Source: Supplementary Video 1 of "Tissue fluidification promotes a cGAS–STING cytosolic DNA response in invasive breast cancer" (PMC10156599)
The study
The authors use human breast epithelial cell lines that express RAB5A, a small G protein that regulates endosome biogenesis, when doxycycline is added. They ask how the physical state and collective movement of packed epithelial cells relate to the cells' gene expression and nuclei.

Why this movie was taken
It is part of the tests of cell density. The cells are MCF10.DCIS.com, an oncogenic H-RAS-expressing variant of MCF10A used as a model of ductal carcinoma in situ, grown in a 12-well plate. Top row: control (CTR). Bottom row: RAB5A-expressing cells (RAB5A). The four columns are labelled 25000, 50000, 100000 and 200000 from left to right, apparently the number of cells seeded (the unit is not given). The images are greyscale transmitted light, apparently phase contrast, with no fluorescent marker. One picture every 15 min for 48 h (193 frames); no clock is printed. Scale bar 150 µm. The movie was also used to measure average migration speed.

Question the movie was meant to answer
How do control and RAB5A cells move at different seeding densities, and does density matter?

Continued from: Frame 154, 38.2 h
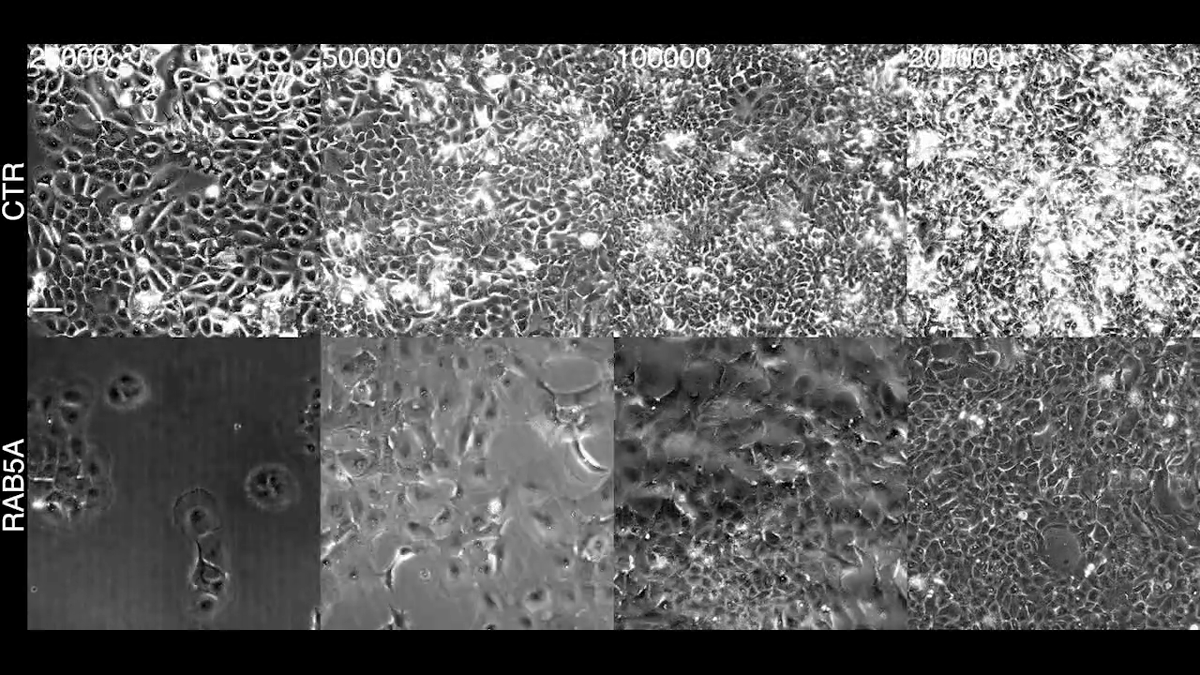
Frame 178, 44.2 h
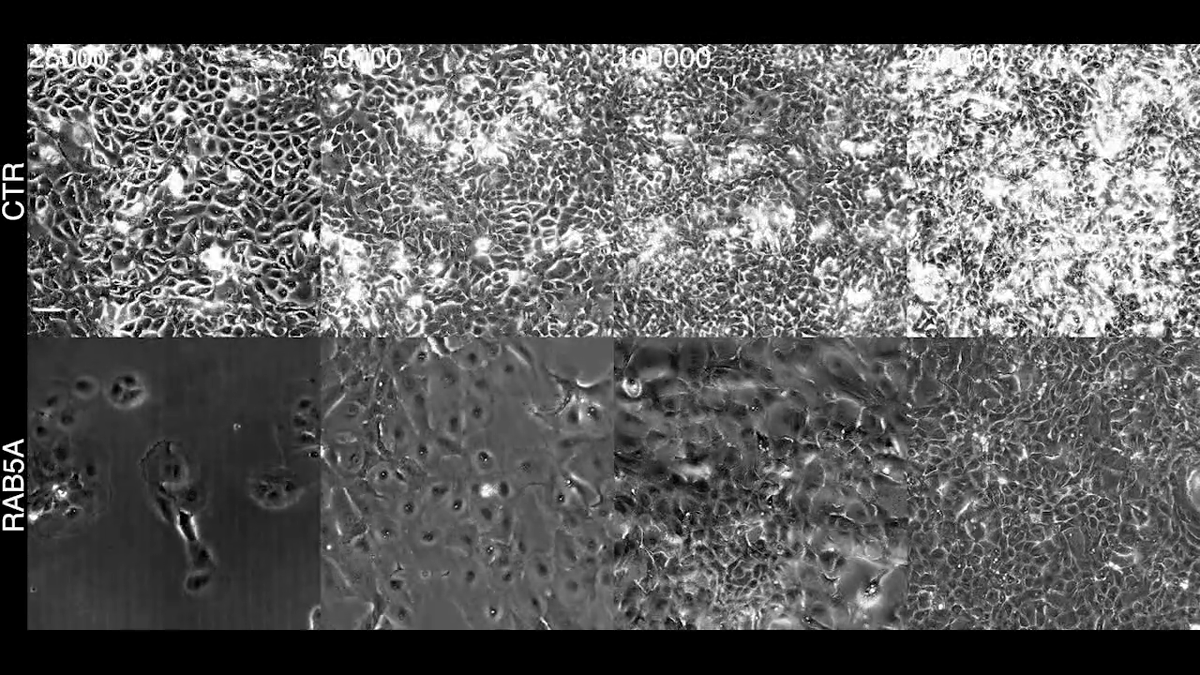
Control cells at 25000 stream together as soon as they are confluent. Across nearly the whole sheet they move the same way, by about six cell diameters in 6 h, one diameter per hour, while their outlines stay joined. The broad cell over the last opening narrows by about 40 h and is no longer distinct by 42 h, and rounded cells come and go, so the sheet is also gaining cells, probably by division. Fresh confluence without RAB5A is thus compatible with fast collective flow.

Control cells in the denser wells are close to arrested. At 50000 they shift by about half a diameter and at 100000 and 200000 by less, with the flat patch at 100000 in place; at 200000 bright zones merge into a large mass, probably piled-up or lifting cells.

RAB5A cells at 50000 fill most of their main gap by about 40–41 h, leaving a corner pocket. Their nuclei remain widely spaced, so closure relies largely on thin, broad spreading, unlike the crowded control sheets.

At 25000, the RAB5A chain lengthens after 41 h: its upper cell extends a lamella away while a taut strand still holds the lower one, suggesting traction opposed by junctions.

RAB5A cells at 200000 creep by one or two diameters, and the flat patch disappears among neighbours. At 100000 a smooth area appears near the lower edge; it could be a hole or a very flat cell.

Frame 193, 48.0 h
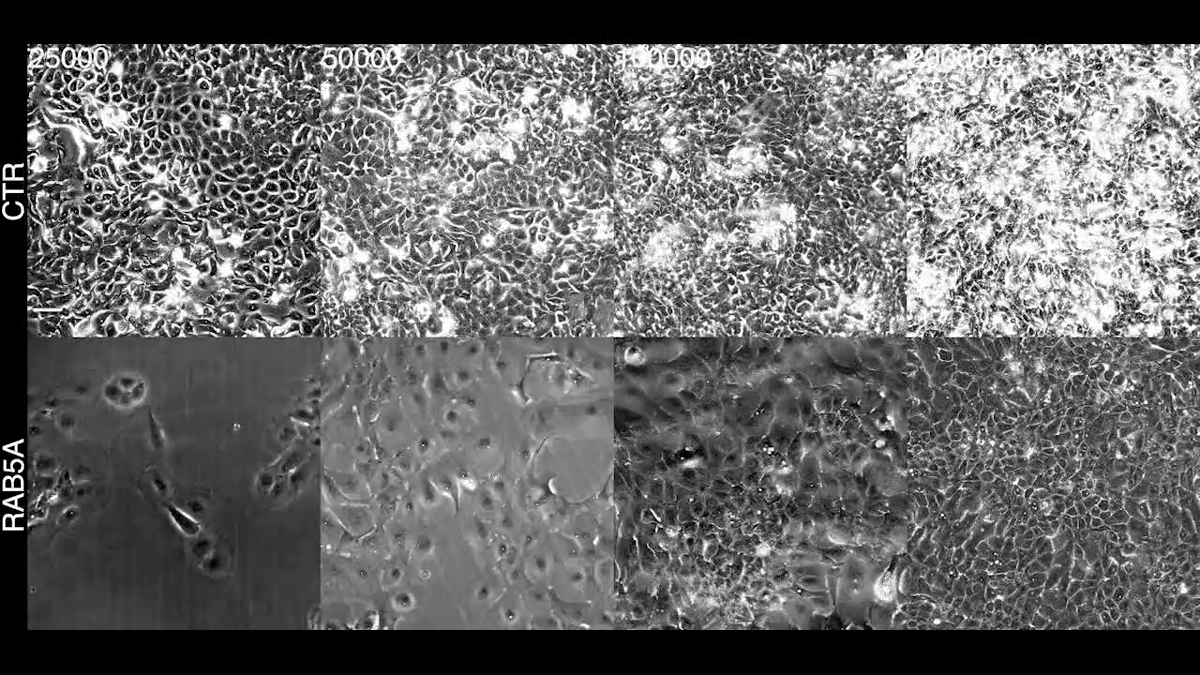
RAB5A cells at 50000 cover the substrate as a sheet too thin to be fully stable. A small round hole opens beside a cell at about 45.0 h and widens to several cell diameters by 46.8 h, then nearly stops growing. Its bright, smooth rim fits tension pulling the edge back, with slow sealing by sparse cells; it could be a break between cells or an aperture through one very flat cell. At 48 h a bright crescent at the rim might be a new protrusion. Closure there was therefore less secure than I implied.

At 25000, the upper RAB5A chain cell loses its lamella by 45.5 h and ends as a separate spindle, so its link to the chain has probably failed. At 100000, RAB5A cells rearrange around the smooth lower area.

Control cells at 25000 keep streaming, by about three cell diameters, now slowing a little as small polygons crowd in. Control cells in the denser wells are nearly motionless, with the flat patch at 100000 still in place. RAB5A cells at 200000 remain intact polygons and shift by less than a diameter, so their long-range flow has also faded. Across the series, dense RAB5A sheets flow fastest and longest, but control sheets also flow for some hours around confluence before they arrest.

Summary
These epithelial cells move by lamellipodial traction, transmit force through junctions, and lose freedom to move as they crowd. Control islands spread, fused and sealed their gaps: by about 5 h at 100000, 21.5 h at 50000 and about 38 h at 25000. Rounded cells that flattened again suggest that division helped. Control sheets then did not stop at once: they streamed together at up to about one cell diameter per hour (200000 and 100000 mainly at 8–14 h, 50000 at 20–26.5 h, 25000 from about 36 h) before arresting. At 100000 a flat patch kept its place from 23 to 48 h, consistent with caging, while bright material accumulated over the 200000 sheet, probably piled-up or extruded cells.

Dense RAB5A sheets flowed faster and for longer. At 200000 the sheet moved at about 2.5 diameters per hour in the first hours, with changes of heading, still at nearly one at 24 h, and at less than half by 30 h. RAB5A cells elsewhere were flatter, with ruffling rims: at 25000 they stayed sparse, and at 50000 they filled most of their gap only by 40–41 h, through thin, broad spreading, with a hole opening at 45 h. Endocytosis and junction turnover were not visible.

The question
Largely answered for these fields. Density matters, and in different ways. In packed wells RAB5A cells move roughly two to six times faster than control cells seeded alike, with long coherent runs, and they slow much later. At 25000 and 50000 RAB5A gives no such advantage: its islands ruffle but gain little ground for the first day, while control islands reach confluence. Time matters as well as seeding number: control flow peaks around or after confluence and fades with crowding, and RAB5A flow also fades after about 30 h. This fits RAB5A mobilizing packed cells more than speeding migration generally. Each condition has one field, low contrast and bright overlying material affect tracking, and the scale bar would put packed cells about 65 µm apart, so speeds are safest in cell diameters; replicates are needed.

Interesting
1. Control sheets stream before they jam: at 25000 nearly the whole sheet moves about six cell diameters between 38 and 44 h, and at 200000 about six between 8 and 14 h, then under one per interval after 20 h. RAB5A may therefore delay arrest as well as undo it. I am confident of the flow, unsure whether cell number or junction maturation ends it. Block division in confluent controls and add RAB5A before or after arrest.

2. RAB5A islands at 25000 barely expand over 48 h while controls reach confluence, and nuclei visible at 50000 increase only slightly. RAB5A might slow proliferation or increase loss; the growth difference is clear in these fields, its cause is not. It also means that RAB5A sheets may stay mobile partly because they crowd less. Count nuclei, measure EdU incorporation and cell death, match sheets for cell number, and include a doxycycline-only control.

3. RAB5A cells at 50000 become very large and thin, and a smooth-rimmed hole widens from 45 to 46.8 h, then stalls. This could be tension exceeding junction strength, or an aperture through one cell. I am confident of the opening, unsure of its nature. Image E-cadherin and a membrane label, and inhibit myosin II.

